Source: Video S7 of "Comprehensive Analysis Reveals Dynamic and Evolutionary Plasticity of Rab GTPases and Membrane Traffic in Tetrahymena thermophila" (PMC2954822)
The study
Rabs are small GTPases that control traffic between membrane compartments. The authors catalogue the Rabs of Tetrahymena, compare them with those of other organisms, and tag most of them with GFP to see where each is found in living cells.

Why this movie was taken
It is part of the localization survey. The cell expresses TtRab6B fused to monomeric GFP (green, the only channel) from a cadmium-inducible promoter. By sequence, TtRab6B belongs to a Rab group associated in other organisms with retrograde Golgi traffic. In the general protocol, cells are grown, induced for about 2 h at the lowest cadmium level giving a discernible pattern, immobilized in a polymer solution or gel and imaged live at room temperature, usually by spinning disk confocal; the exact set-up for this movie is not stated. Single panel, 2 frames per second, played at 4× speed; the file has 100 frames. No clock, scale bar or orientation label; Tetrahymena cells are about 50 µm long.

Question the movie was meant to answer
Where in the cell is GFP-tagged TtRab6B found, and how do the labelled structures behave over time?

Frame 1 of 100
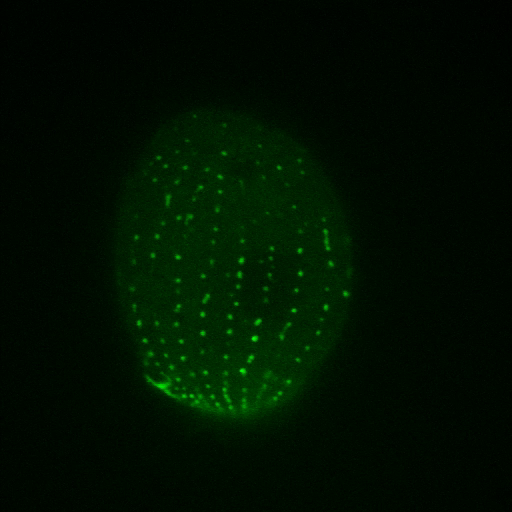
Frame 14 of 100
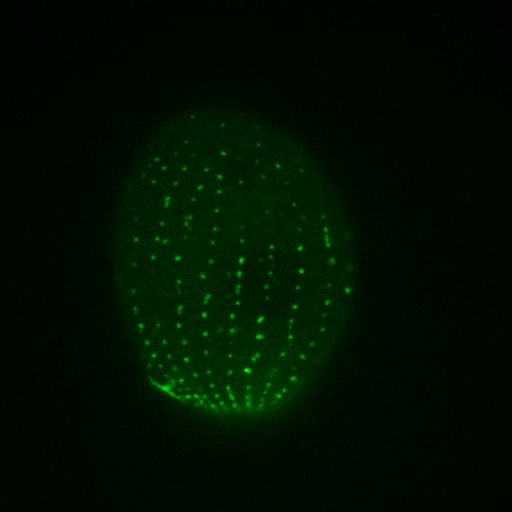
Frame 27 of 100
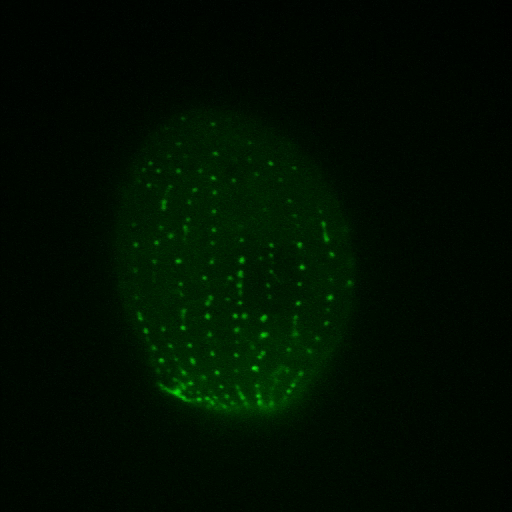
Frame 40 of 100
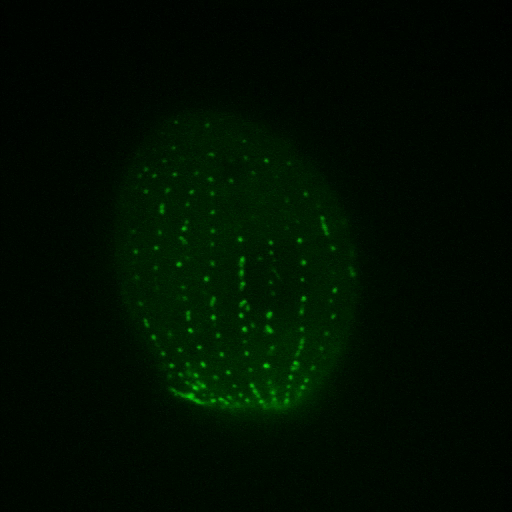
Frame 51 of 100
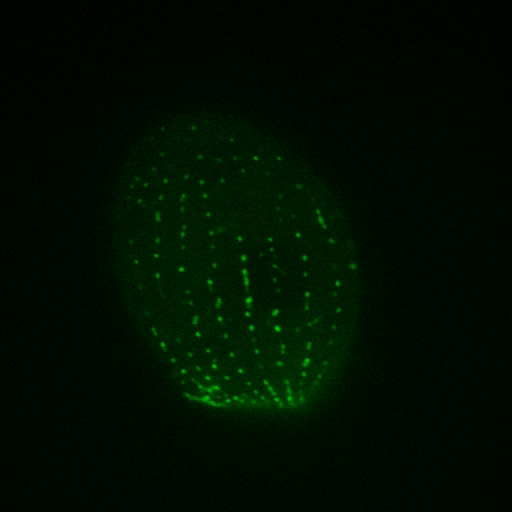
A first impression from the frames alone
The branched TtRab6B structure is the only large, continuous labelled membrane, and it shows no filling or emptying cycle. Frames: a forked structure several µm long (if the cell is 50 µm) persists for 49.5 s, moves with the cortex, and later looks like a line with a stem toward nearby puncta. No round vacuole swells or collapses beside it. Its form differs from every other labelled compartment. Inference: it could be tubular membrane around a contractile vacuole or its pores, the slit-like cytoproct, or oral-associated membrane. A second TtRab6B site would matter because a Golgi-type Rab would not predict it. The missing cycle weakly disfavours an active contractile vacuole, but one slow cycle could outlast the movie and the vacuole lumen is unlabelled.

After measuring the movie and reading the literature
A Golgi-type Rab marks a lasting front-edge line
In the one Tetrahymena cell filmed, a Golgi-type Rab protein labels a lasting line at the front edge as well as separate dots; the line may belong to the cell's mouth or may be crowded Golgi membrane, and it is very unlikely to be the water-pumping vacuole.

What could not be tested comes first: there is no mouth marker, no brightfield and no second movie of this Rab. Everything below is one cell.

Tetrahymena keeps its Golgi as many small stacks under the surface, and TtRab6B, a Golgi-type Rab, marks rows of dots. The first reader noticed a continuous forked line at the crowded pole.

A line is there in 100 of 100 frames. With the cell's turn removed, its bright centre stays put. Compared with dots elsewhere, it is clearly continuous: both arms exceed the 95th percentile of 829 control measurements in every frame, or in 95 frames as a ratio to the hub. Compared with dots in the same crowded pole, the contrast is much weaker. One arm alone is not unusual (8% of 197 controls exceed the left arm's median); only a line running both ways from a hub stands out. Some of the continuity is therefore crowding. Shorter linear segments also exist.

The fork is not fixed. A side branch is joined at first, apart at about frames 31-53, and a stem touches again near 57 and in 93-99. The branches resemble the mobile tubules in the authors' legend, but fusion or exchange is untested.

No filling cycle is seen: dark lumen in 0 of 100 frames, while the same test finds the nucleus in all 100 and a similar one follows a vacuole in Video S1. Place is the stronger argument. The dots crowd at the front of the cell; vacuole pores and cytoproct lie at the back.

That leaves the mouth or crowded Golgi membrane. Stills of other Rabs show mouth label as a bright or forked line at a flattened front edge, a likeness judged by eye. Against it, mouth label in Videos S1 and S6 looks different, and none of three TtRab6B cells in the paper's still shows the line. I put the mouth at about 52% and crowded Golgi membrane at about 38%.

The paper lists TtRab6B as Golgi and does not mention the line in text, legends or the figures that show this Rab. Its table of secondary sites was unavailable. The paper already reports secondary mouth label for other Rabs, so this would be a new case of a known kind. A two-colour z-stack with a centrin or membranelle marker would decide it.

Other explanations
1. Golgi membrane, tubules or puncta crowded along an anterior row or seam and merged by the optics: about 38%. For: crowded-pole controls approach the line's arms, other linear segments exist, tubules are reported in the legend, and 0 of 3 still cells show a line. Against: the two-armed form exceeds 197 of 197 control measurements when its arm medians are compared (46.9 and 55.6 versus maximum 43.7); it lasts 100 of 100 frames.
2. Accumulation caused by overexpression or immobilisation: about 7%. For: inducible transgene, 1 cell. Against: other puncta look as in Fig 4C. Not testable here. The blot (S3 lane 6) shows a main band near 66 kD, which gives no sign of a degraded tag but does not address this.
3. Contractile vacuole or pores: about 1-2%. Against: posterior; dark lumen in 0 of 100 frames.
4. Cytoproct: about 1%. Against: posterior.
5. Imaging artefact: below 1%; no splice, no saturation seen, and drift was removed.

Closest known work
PMC2954822 (opened; source and nearest). Same: same construct, anterior puncta, mobile tubules; secondary oral label reported for several other Rabs (for example TtRab4A, TtRabD19, TtRabD5). Differs: no continuous anterior line is described for TtRab6B. What is left as new is that line in one cell and the changing contact of its side branches.
PMC6813674 (opened, passages): oral apparatus near the anterior pole, cytoproct and vacuole pores posterior; the passages read do not deal with Rab6.
PMC10565251, PMC12151471, PMC9159632 (not opened; search openings only): Tetrahymena patterning and mucocysts; openings do not mention Rab6.
Six searches returned no report of Rab6 at a ciliate mouth; a limited search of titles and abstracts.

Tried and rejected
The first continuity ratio was biased by its end points and by using mostly non-anterior puncta; it was replaced by checks, which weakened the claim. Low-threshold components merge the line with neighbours (87-142 px). Automatic angle finding jumped in late frames, so its kymograph and length are approximate. Raw dimming was rejected as a signal since puncta dim alike. Matching with the oral label in S1 and S6 failed (blob or inner body). Opening Table S2 failed.

